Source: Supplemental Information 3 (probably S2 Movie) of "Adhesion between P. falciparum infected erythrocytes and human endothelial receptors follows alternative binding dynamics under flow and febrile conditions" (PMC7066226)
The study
The authors pass infected human erythrocytes over cultured cells carrying different endothelial receptors in a laminar flow chamber, and track individual erythrocytes by software. They vary shear stress, temperature, parasite stage and the presence of knobs (small protrusions on the infected cell surface).

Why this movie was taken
It is an example of tracking over a layer of CHO-745 hamster cells expressing the human receptor CD36. If it is S2, the erythrocytes carry knobless trophozoites (isolate IT4 or 3D7, not stated) at 2 dyn/cm²; from the file order alone, S3 (knobby trophozoites, 3 dyn/cm²) cannot be excluded. Single panel, transmitted light. Coloured, numbered circles are software labels for detected erythrocytes, not fluorescence. In the experiments, images were taken every 5 s for 10 min at these shear stresses. There is no printed clock or scale bar; the file contains many repeated frames, and its playback order is not stated.

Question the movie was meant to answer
How do infected erythrocytes behave on CD36-expressing cells under this flow?

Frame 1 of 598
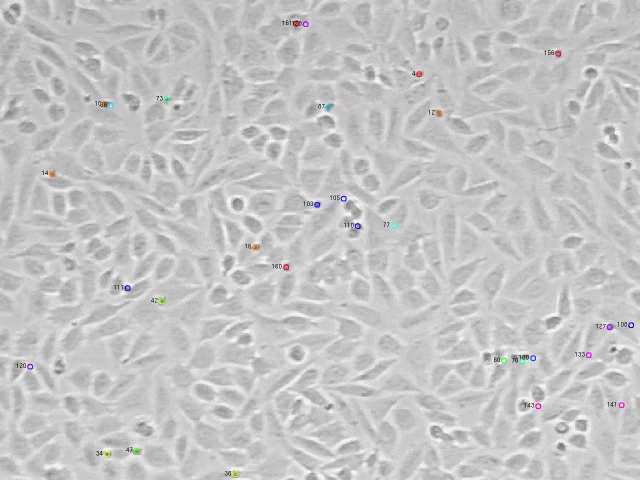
The infected erythrocytes here meet a carpet of hamster cells that stands in for the vessel wall. In mature infections, the parasite exports the adhesin PfEMP1 to the erythrocyte surface, where many variants bind CD36. In the body, this holds the cell in small vessels and away from the spleen. CHO-745 cells make almost no glycosaminoglycans, so the displayed CD36 should dominate binding. Flow pushes each captured cell along while bonds at its trailing side resist; whether it arrests, rolls or detaches depends on how quickly bonds form and break. Knobs, where present, concentrate PfEMP1, so they should strengthen that grip; nothing in this frame shows whether these cells carry them, or which parasite stage they hold.

At this moment the CHO cells form a nearly confluent layer of spindle-shaped and polygonal cells, with some rounded ones that are probably dividing or loosely attached. About thirty labels are scattered across the layer, mostly singly with a few close groups, as expected if receptor is available widely. Several mark small dark bodies consistent with erythrocytes, but others ring places where no cell is clear, so labels are not a reliable count of bound cells. One frame cannot separate rolling from arrest, and because playback order is not stated, this need not be the start of perfusion.

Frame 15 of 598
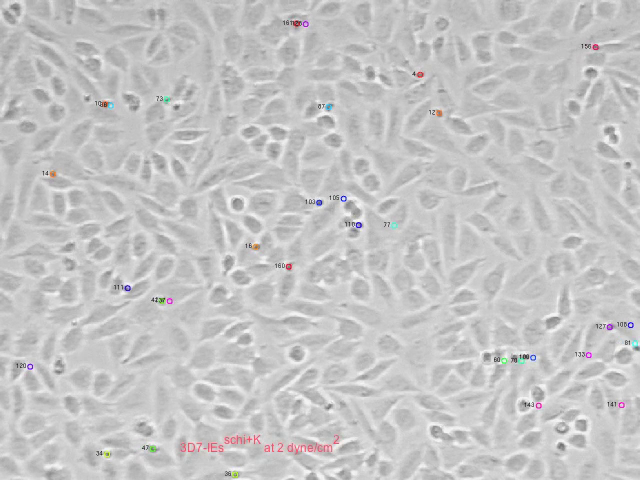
The schizont-stage erythrocytes fall into two groups: most are held firmly on the CD36 layer, while a few creep across it. Most labelled positions, including 14, 12 and 87, stay put. Cell 156 travels roughly the length of a CHO cell in successive steps, cell 47 begins slowly, speeds up and then eases off, and 103 and 160 shift only slightly, all broadly in the same direction. This shared heading fits flow-driven movement, and the uneven pace probably reflects trailing PfEMP1–CD36 bonds breaking while new ones form ahead. In other work on CD36-expressing CHO cells, round schizont-stage cells roll more stably than the flipping, disc-shaped trophozoite-stage cells [PMC9785914], but rotation is not resolved here, so sliding remains possible. New labels appear beside 42 and at the field's downstream edge; neither proves a fresh capture.

The caption that fades in reads 3D7 "schi+K" at 2 dyn/cm², most likely schizonts with knobs, so PfEMP1 should be concentrated on those protrusions.

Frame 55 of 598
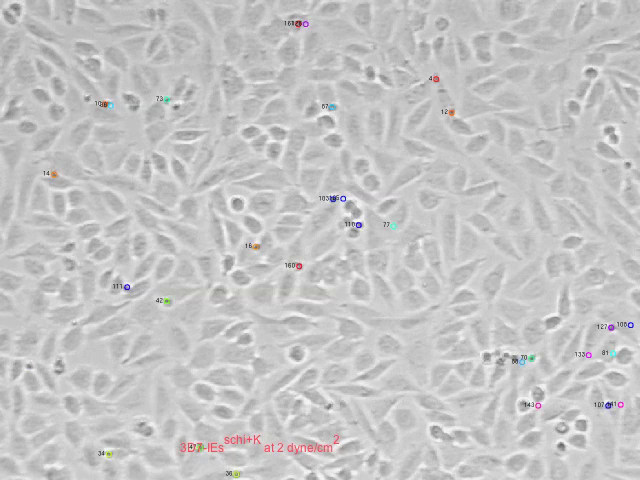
The schizont-infected erythrocytes now show that arrest on CD36 can be temporary. Cell 12, which I had listed among the stationary ones, creeps downstream and then stalls beside a CHO cell. Cell 4 advances in two steps separated by a long pause. Cells 103 and 160 move early and then slow, while 47 makes the longest run, in uneven bursts. Neighbours such as 14, 16 and 34 hardly move under the same imposed flow, so local adhesion probably sets the pace: a cell advances when trailing PfEMP1–CD36 bonds fail and stalls where new bonds or more receptor hold it. Uneven cell height could also alter drag locally or obstruct the erythrocyte.

Cell 156 reaches the downstream edge and leaves view, which need not mean detachment. Label 81 jumps upstream and 100 shifts back within a cluster of dark bodies; both are probably tracking reassignments, since adherent cells should not travel against flow. The loss of labels 60 and 120 and the appearance of 107 likewise do not establish release or capture.

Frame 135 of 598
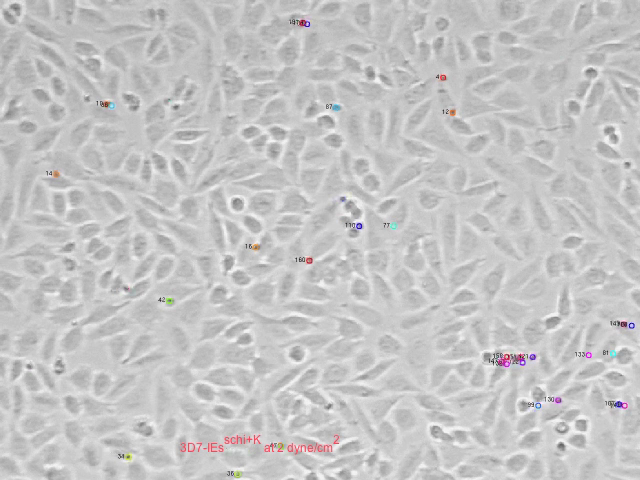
The schizont-infected erythrocytes keep switching between holding and creeping on CD36, each on its own schedule. Cell 47 stays the fastest and mostly gathers pace, covering several erythrocyte widths. Cell 34, which I had grouped with the barely moving cells, holds at first and then starts downstream. Cell 160 likewise pauses before resuming on a slightly oblique path, while 4 creeps early and stalls; 12 and 16 stay essentially fixed. Under steady imposed flow, such unsynchronised starts and stops fit chance failure and re-formation of a few load-bearing PfEMP1–CD36 bonds better than a change in shear. The oblique path may reflect flow deflected by uneven CHO cells, or patchy receptor.

Cell 103 advances to a group of rounded cells before its label is lost; a dark body remains there, so release is not shown. Dark bodies also persist where labels 73 and 111 vanished. The labels crowding the downstream cluster mostly mark bodies already present, so they do not show a burst of capture.

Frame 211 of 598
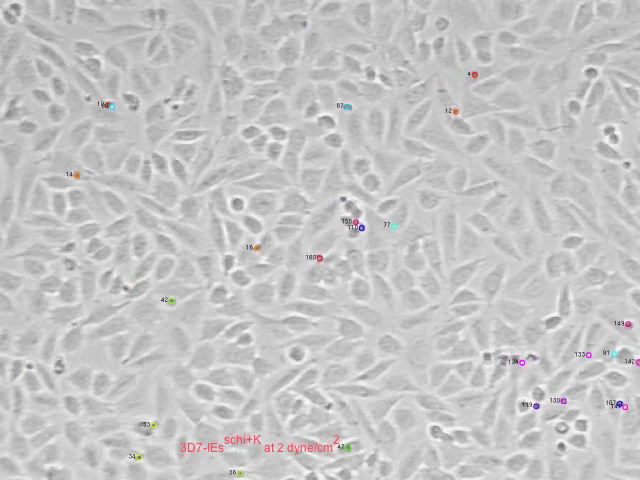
Even long-held schizont-infected erythrocytes can lose their grip on CD36. Cell 14, stationary since the start, holds through about the first half of this interval, lurches downstream, then creeps on more slowly, a few erythrocyte widths in all. Cells 87 and 34 slip early and nearly stop, 160 makes one short step and slows, and 4 advances in separate steps. Cell 47 still travels farthest, but stalls briefly before moving again. Cells 12, 16 and 42 barely shift.

Because these releases come at different times, a flow surge is unlikely. Probably the last few load-bearing PfEMP1–CD36 bonds fail together, the cell is pushed forward, and new bonds catch it. Arrest and creeping thus look like phases of one process, rather than the two fixed groups I first described.

Labels disappear from the downstream cluster and near the upper edge while dark bodies remain, so this is not mass detachment. Label 33 appears where a dark body already sat and then edges downstream, so it need not be a new capture.

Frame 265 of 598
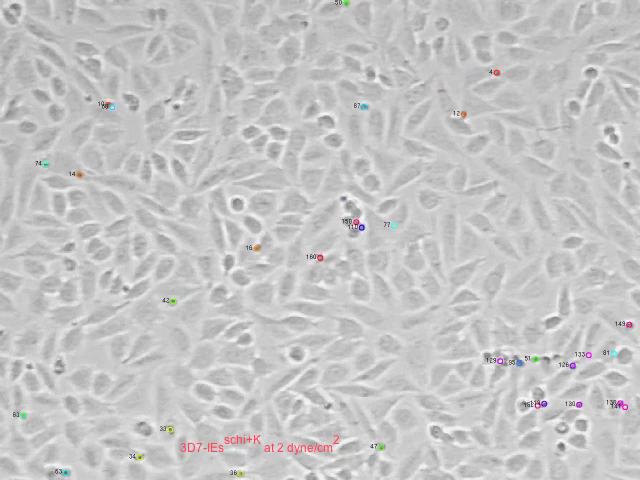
The CD36 layer is now gaining schizont-infected erythrocytes upstream while a downstream cluster sheds some. Cells 74 and 63 come into view at the upstream edge in the second half of the interval. Cell 74 travels several erythrocyte widths in that short time, faster than 47, the earlier front-runner, so it probably carries few load-bearing PfEMP1–CD36 bonds. Cell 83 appears inside the field where no body lay one image earlier and then hardly moves: the simplest reading is capture straight from flow.

At the cluster's leading edge, two or more dark bodies come away early and creep on; one of them, 126, gets furthest, and others follow behind it. They stay on the surface, so this is bond failure followed by creep rather than washout.

Cell 14 barely moves after its earlier lurch, which supports re-formed bonds catching it. Cell 87 slips early and then holds, 4 makes its largest step midway, and 12 creeps mostly at the end, while 16 and 34 stay put. Label 51's backward jump is probably reassignment.

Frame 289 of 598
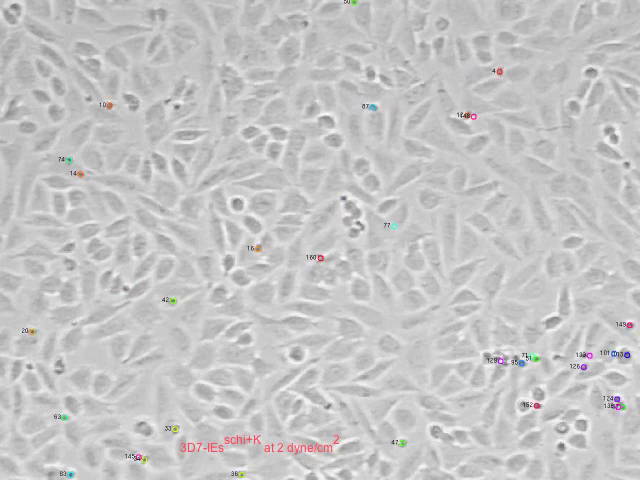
Schizont-infected erythrocytes entering the field are creeping much faster than their long-held neighbours on the same CD36 layer. Cell 63 is now the front-runner, covering about a CHO cell's length at a fairly even pace. Cell 74 moves about half as far, similar to 47, so its earlier lead has gone. It has nearly drawn level with 14, which barely shifts. Under almost identical local flow, that contrast points to differences in bond number or strength, set by PfEMP1 display or local CD36, though the underlying CHO surface may contribute.

The larger steps of 63 and 74 fall at different times, and 87 slips mainly early, then almost holds, so each cell seems to move on its own bond failures rather than on a common flow pulse. Cell 12 edges forward late, while 16, 42 and 160 stay arrested.

Cell 20 appears near the upstream edge where no body was visible one image earlier, and at first barely creeps: probably a fresh capture from flow. Labels 110 and 150 vanish while their dark bodies remain, so no release is shown there.

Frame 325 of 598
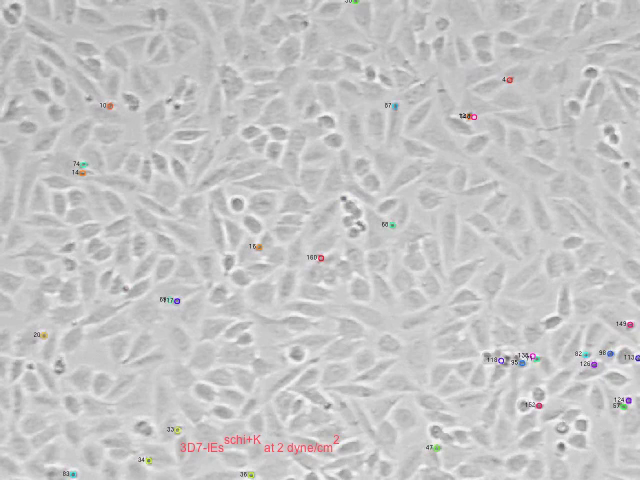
The schizont-infected erythrocytes keep passing between creep and arrest on CD36, and a fast newcomer can be caught too. Cell 74 creeps early, then stops almost beside the long-held 14. A shared patch of abundant CD36 or a feature of the CHO surface could hold both, though 74 may simply have built up more PfEMP1–CD36 bonds by itself.

Just downstream of the mid-field rounded CHO cells, a dark body appears early on bare surface, creeps an erythrocyte width or two and then holds, taking the label 68. It may have landed from flow or hopped off the clump beside it. The empty ring 77 had marked no cell there. By contrast, 42 becomes 117 on the same body.

Elsewhere timing differs: 20 steps early and slows, 4 moves in the first half, 47 makes two separate jumps, and 36 holds until a last-moment slip. Cell 87 creeps early, holds, then makes its largest advance at the end. Cells 10 and 160 barely move.

Cell 63 keeps advancing until it vanishes between one image and the next, with no body along its path ahead, so it has probably detached. Downstream, label 98 jumps forward and then holds, either a brief slip and recapture or a label swap.

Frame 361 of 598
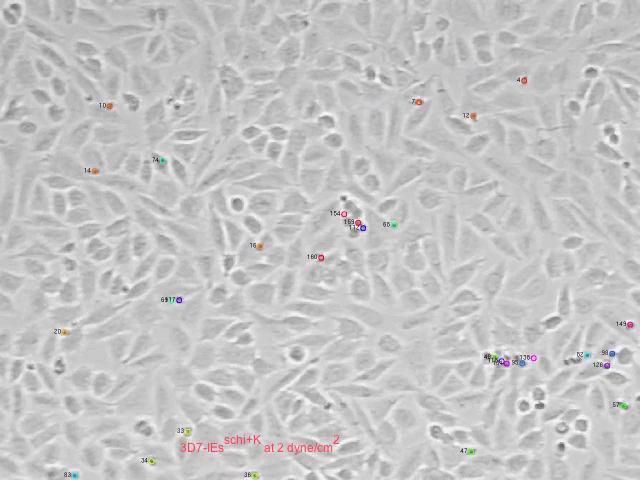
The schizont-infected erythrocyte 74 regains motion after its arrest: it breaks away from beside 14 early, then creeps well over a CHO cell's width, in uneven steps. Cell 14 holds until the end before slipping, so any shared patch did not trap both equally; 74 probably kept fewer load-bearing PfEMP1–CD36 bonds.

Cell 20 starts quickly and settles; 87, relabelled 7, likewise slows. Cell 47 gathers pace, while 10, 12, 16 and 160 stay held. Late advances by 74, 14, 4, 47 and 126 coincide, so a small flow fluctuation or uneven frame timing may add to chance bond failure, although 20 and 7 barely respond.

The downstream cluster also sheds cells: two or three unlabelled dark bodies leave its leading edge and creep together toward 82, so they remain surface-bound, perhaps stuck to one another. Cell 124 reaches the field edge. New labels 112, 154 and 159 mark bodies already present, so they are not fresh captures.

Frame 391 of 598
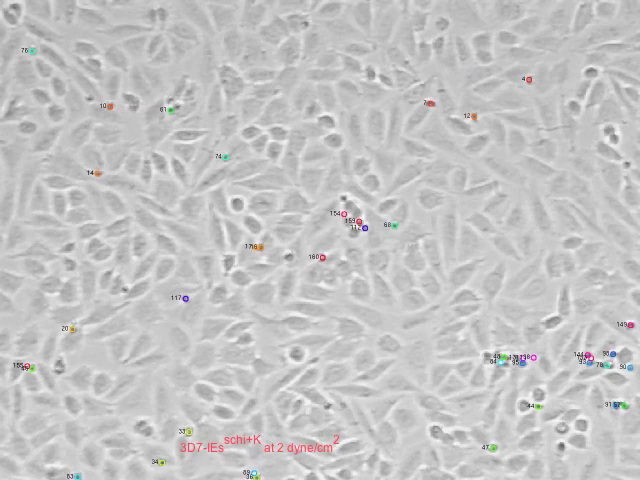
Schizont-infected erythrocyte 74 is now the front-runner, creeping roughly a spindle-shaped CHO cell's length after breaking from its earlier arrest. It steps quickly, almost stalls, then resumes, as expected if trailing PfEMP1–CD36 bonds fail and re-form without ever holding it for long. Cell 47 moves most early and then slows, while 10, 12 and 16 stay held.

Cells 7, 20 and 34 hold for most of the interval and slip together at the end. A small flow fluctuation or a gap in frame timing could explain that, but 74 does not speed up then, so local bond strength still seems to decide who yields.

Downstream, the dark bodies shed by the cluster creep to beside 82 and 126, where labels are reshuffled. At least some probably lodge there; 90, labelled later at the edge, may be one that moved on.

Cell 76 enters upstream already creeping, whereas the newly labelled 45 hardly moves. Cell 61 appears next to two dark bodies where none lay one image before, and then creeps slowly, so it has probably been caught from flow there. Cell 44 marks a body already present.

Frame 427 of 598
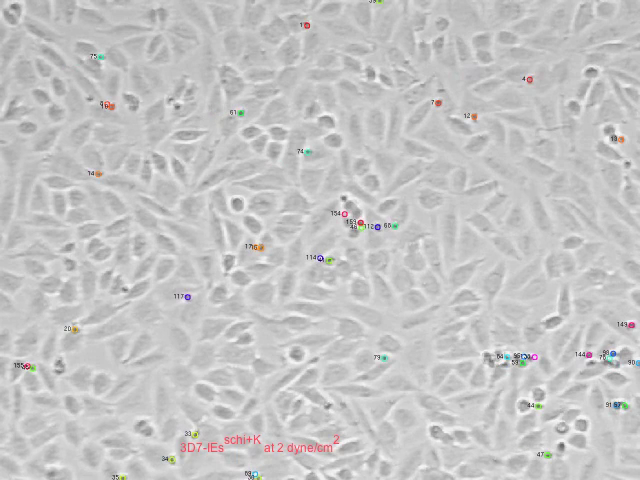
Schizont-infected erythrocyte 61 slips past two dark bodies held near the upstream side and becomes one of the fastest creepers, leaving them behind. It starts slowly, runs, stops completely mid-interval, then runs again, so its PfEMP1–CD36 bonds probably gave way and re-caught it at least once.

Cell 74 still travels farthest, without a real stop, while 76, relabelled 75, gathers pace behind it. Cell 47 does the opposite of last time, almost holding at first and then accelerating. Around mid-interval 74, 75, 61, 47 and 90 all make large steps within a few images, so a flow fluctuation may contribute. Yet 61 then stalls while 47 and 75 keep going, and 4, 10, 12, 14 and 16 stay held, so each cell's own bonds still matter most.

Label 83 vanishes as 35 appears just downstream and soon slows: perhaps one cell slipping and being recaught. At the very end, 79 appears mid-field on surface that was bare one image earlier, far from any other body, so it has most likely been captured straight from flow. Changes in the downstream cluster are mostly relabelling.

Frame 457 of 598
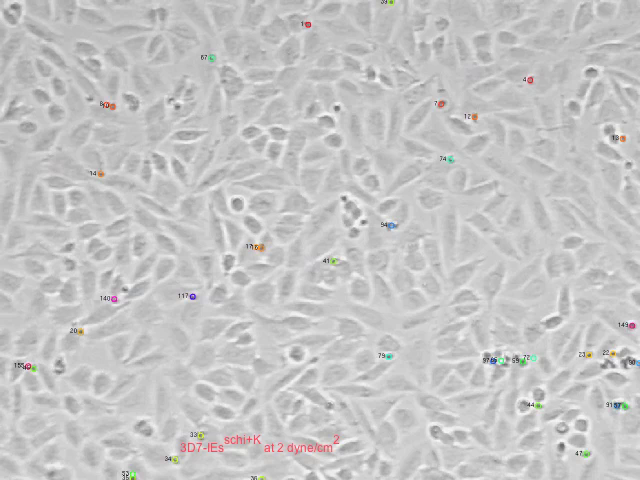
Moving schizont-infected erythrocytes are now being stopped by ones already bound, not only by the CD36 layer. One dark body leaves the downstream cluster early, creeps on (labelled 23 partway) and slows beside the next group. Near mid-field, 112 drifts up to the arrested 68, and a single dark clump, relabelled 94, remains there. A bound cell probably blocks the one behind it or slows local flow, giving PfEMP1 time to bind CD36; stickiness between erythrocytes is possible too.

Cell 74 stays the front-runner, surging mid-interval. Cell 75, relabelled 67, almost pauses early and then gains speed. Label 61 vanishes, but an unlabelled body later sits farther along its path, so it probably crept on. These cells and 47 all slow together early on, so flow or frame timing may contribute, yet 4, 10, 12 and 16 hold throughout.

Cell 79 creeps only slightly, so it is well anchored. Cell 140 appears inside the field where no body was visible one image earlier and creeps on at once: a cell probably captured from flow that rolls or slides instead of arresting.

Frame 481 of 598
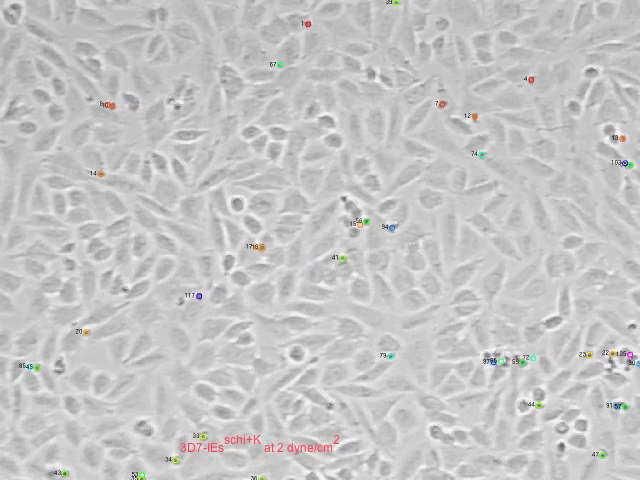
Newly arrived schizont-infected erythrocytes are still outrunning long-held ones on CD36, and one of them is closing on a slower cell ahead. Cell 140 barely moves at first, then creeps steadily downstream. Its label is lost, but a dark body continues on the same path and ends just behind 117, which has itself only edged forward, so this is tracking loss rather than release.

Cell 67 is the front-runner with 140, each covering about twice the distance of 74. The largest steps of 67 and 74 come at different times, which points to each cell's own bonds rather than a shared change in flow. Cell 41 makes one slip of about an erythrocyte width, then holds, as expected if a few PfEMP1–CD36 bonds failed and new ones caught it. Cells 4, 10, 12, 14 and 16 stay anchored.

An unlabelled dark body, probably former cell 61, moves on downstream and then disappears from open surface; detachment is likely but not seen directly. Labels 56, 15 and 103 mark bodies already present, whereas 43 appears inside the field where no body lay one image before, another probable capture, and creeps on.

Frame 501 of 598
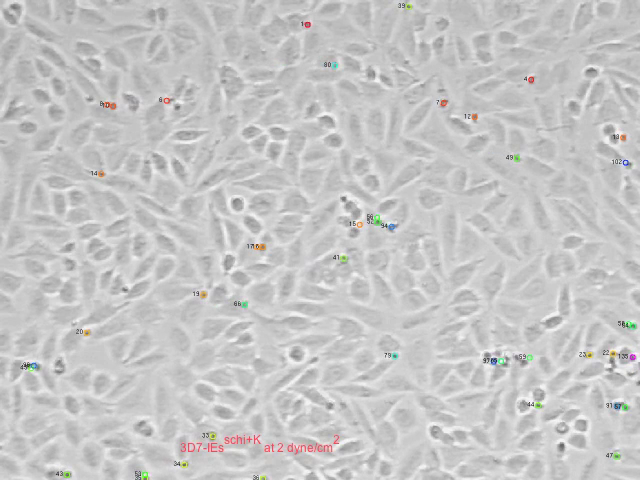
A fast-creeping schizont-infected erythrocyte meets a slow one and, this time, the encounter does not end in arrest. The body that had come up behind 117 draws level with it. One erythrocyte (66) then leaves on the downstream side, hesitates and runs on, while another (19) stays at 117's old position. Most simply, the newcomer slid past; because the two touched, it could instead have dislodged 117 and taken its place. Either way, contact alone does not guarantee capture. By contrast, 56 creeps early and then stalls just short of 94, which fits local blocking or renewed PfEMP1–CD36 bonding.

Cell 74, relabelled 49, starts quickly and nearly stops. Cell 67 probably continues as 80, found farther along its path. Cells 34, 39 and 47 step together midway, suggesting a shared flow or frame-timing effect, but 4, 10, 12, 14 and 16 stay anchored and 41 holds after its slip.

Label 64 marks a body already present, and a body remains where 59 was, so neither shows capture or release.

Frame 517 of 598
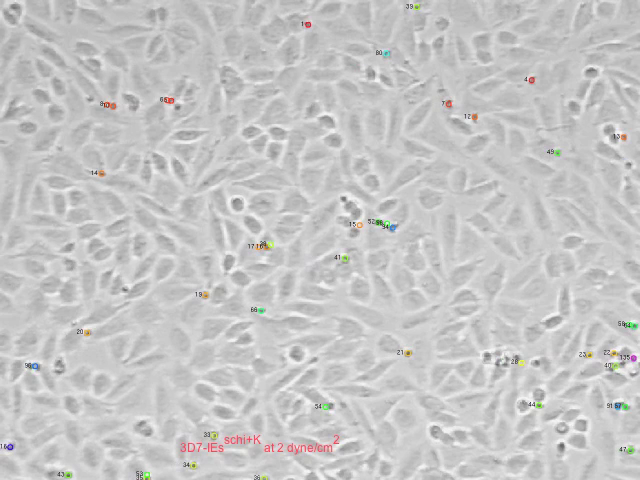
Schizont-infected erythrocytes keep re-entering motion after near-arrest on CD36. Cell 49, nearly stopped last time, steps forward early, pauses, then gains speed, while 80 leads, covering several erythrocyte widths. Cell 66 does the reverse: it creeps in the first half, including while 49 pauses, then stalls while the other two accelerate. A shared flow change cannot easily explain opposite trends, so the balance between failing and newly formed PfEMP1–CD36 bonds probably differs from cell to cell.

Cell 79, relabelled 21, slips an erythrocyte width or two, so the firm anchoring I described was temporary. Cells 7 and 34 advance late, whereas 4, 10, 12 and 14 hold.

At the very end, one dark body separates from the downstream cluster but stays nearby, consistent with partial bond failure rather than washout. A cell labelled at the upstream edge creeps slowly inward; 54 marks a body already present, and a body remains where label 102 vanished.

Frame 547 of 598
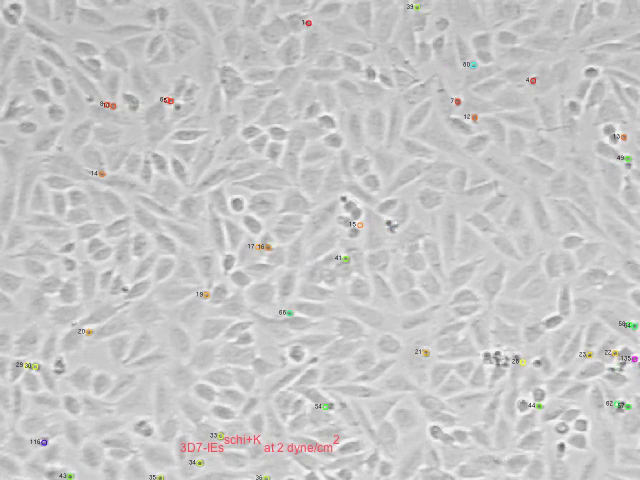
Schizont-infected erythrocytes on CD36 keep creeping at very different speeds, and one now slows as it nears another bound body. Cell 80 leads, covering well over a CHO cell's width without a lasting stop. Cell 49 runs fast, then loses pace as it comes up to a dark body already held beside rounded CHO cells. Local blocking or fresh PfEMP1–CD36 bonds could explain this.

Cells 66 and 21 advance in the first half and then nearly hold, while 80 keeps going, so bonds probably re-caught them. Their main steps coincide with the largest steps of 49 and 80, which suggests a brief flow change or uneven frame timing. Cell 7 slips only at the end, and 10, 12, 14, 16 and 41 hold throughout. Cell 116 creeps inward from upstream.

Cell 47, long a front-runner, lingers at the downstream edge and then vanishes, probably by leaving view. The mid-field clump loses its labels but stays put, so the group remains bound.

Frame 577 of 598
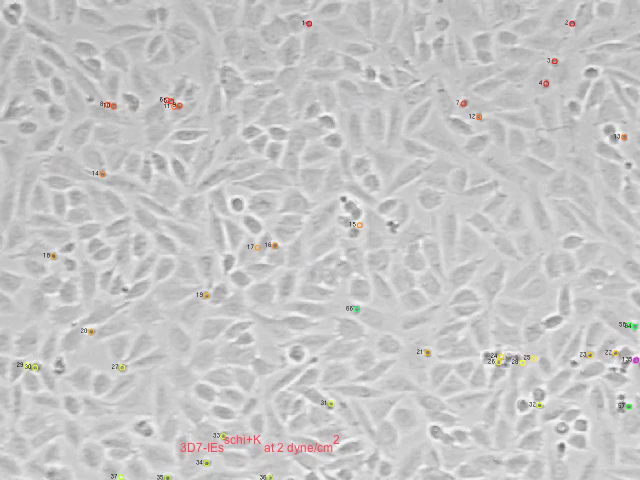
Even well-anchored schizont-infected erythrocytes are yielding on CD36. Cell 4 slips about an erythrocyte width or two at the start and then holds. Cells 12 and 16 hold until late before edging forward, while 10 and 14 stay fixed. This again fits brief failure and renewal of PfEMP1–CD36 bonds. The dark body that had separated from the downstream cluster repeats the pattern: it holds for half the interval, runs about five erythrocyte widths on, and is caught again before reaching the next group.

Cell 66 recovers from its near-arrest and creeps more than a CHO cell's length, pausing early. Cell 80's label is lost, but its body stays visible and becomes 3 farther along the path, moving quickly.

Around mid-interval, 2, 39, 41 and 66 step together, suggesting a shared flow effect, though 14 and 21 barely respond. Cell 41 slips an erythrocyte width or two and is gone in the next image, with bare surface left behind, so it has probably detached. Cell 18 appears upstream where no body lay one image before, a probable capture. Cell 27 is more likely a late detection, since an unlabelled body had crept past a dark cell toward that spot.

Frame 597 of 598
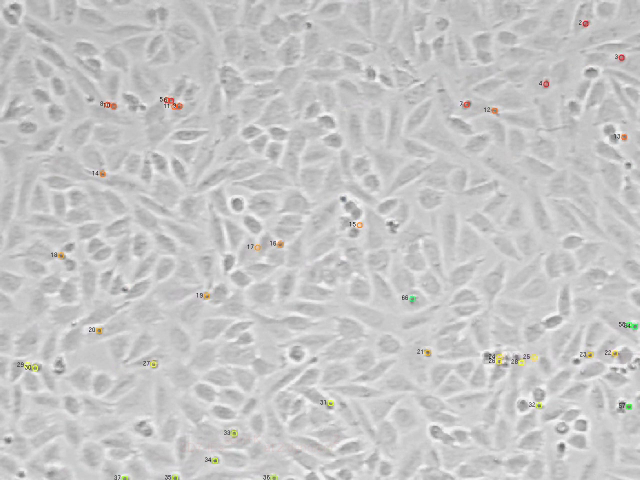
At the end of the movie, schizont-infected erythrocytes are still creeping over CD36 beside anchored ones, with no clear washout. Cells 3 and 66 travel farthest, about a CHO cell's length, without a lasting stop. Cell 27 creeps slowly, then covers most of its distance late. Cell 2 makes one slip and then holds, and 18 similarly slips toward a rounded cell. Cell 12 starts late, moving obliquely, while 4, 10, 14, 19 and 21 stay put. Such individual timing again fits PfEMP1–CD36 bonds failing and re-forming cell by cell: 66 eases off while 27 is at its fastest, so a common change in flow is not needed.

A dark body remains where label 1 vanished, so it was not released. Overall, many knobby schizonts stay surface-bound at 2 dyn/cm² while alternating between arrest and intermittent creep. Whether they roll or slide remains unresolved, as does how much knobs contribute, without a knobless comparison here.

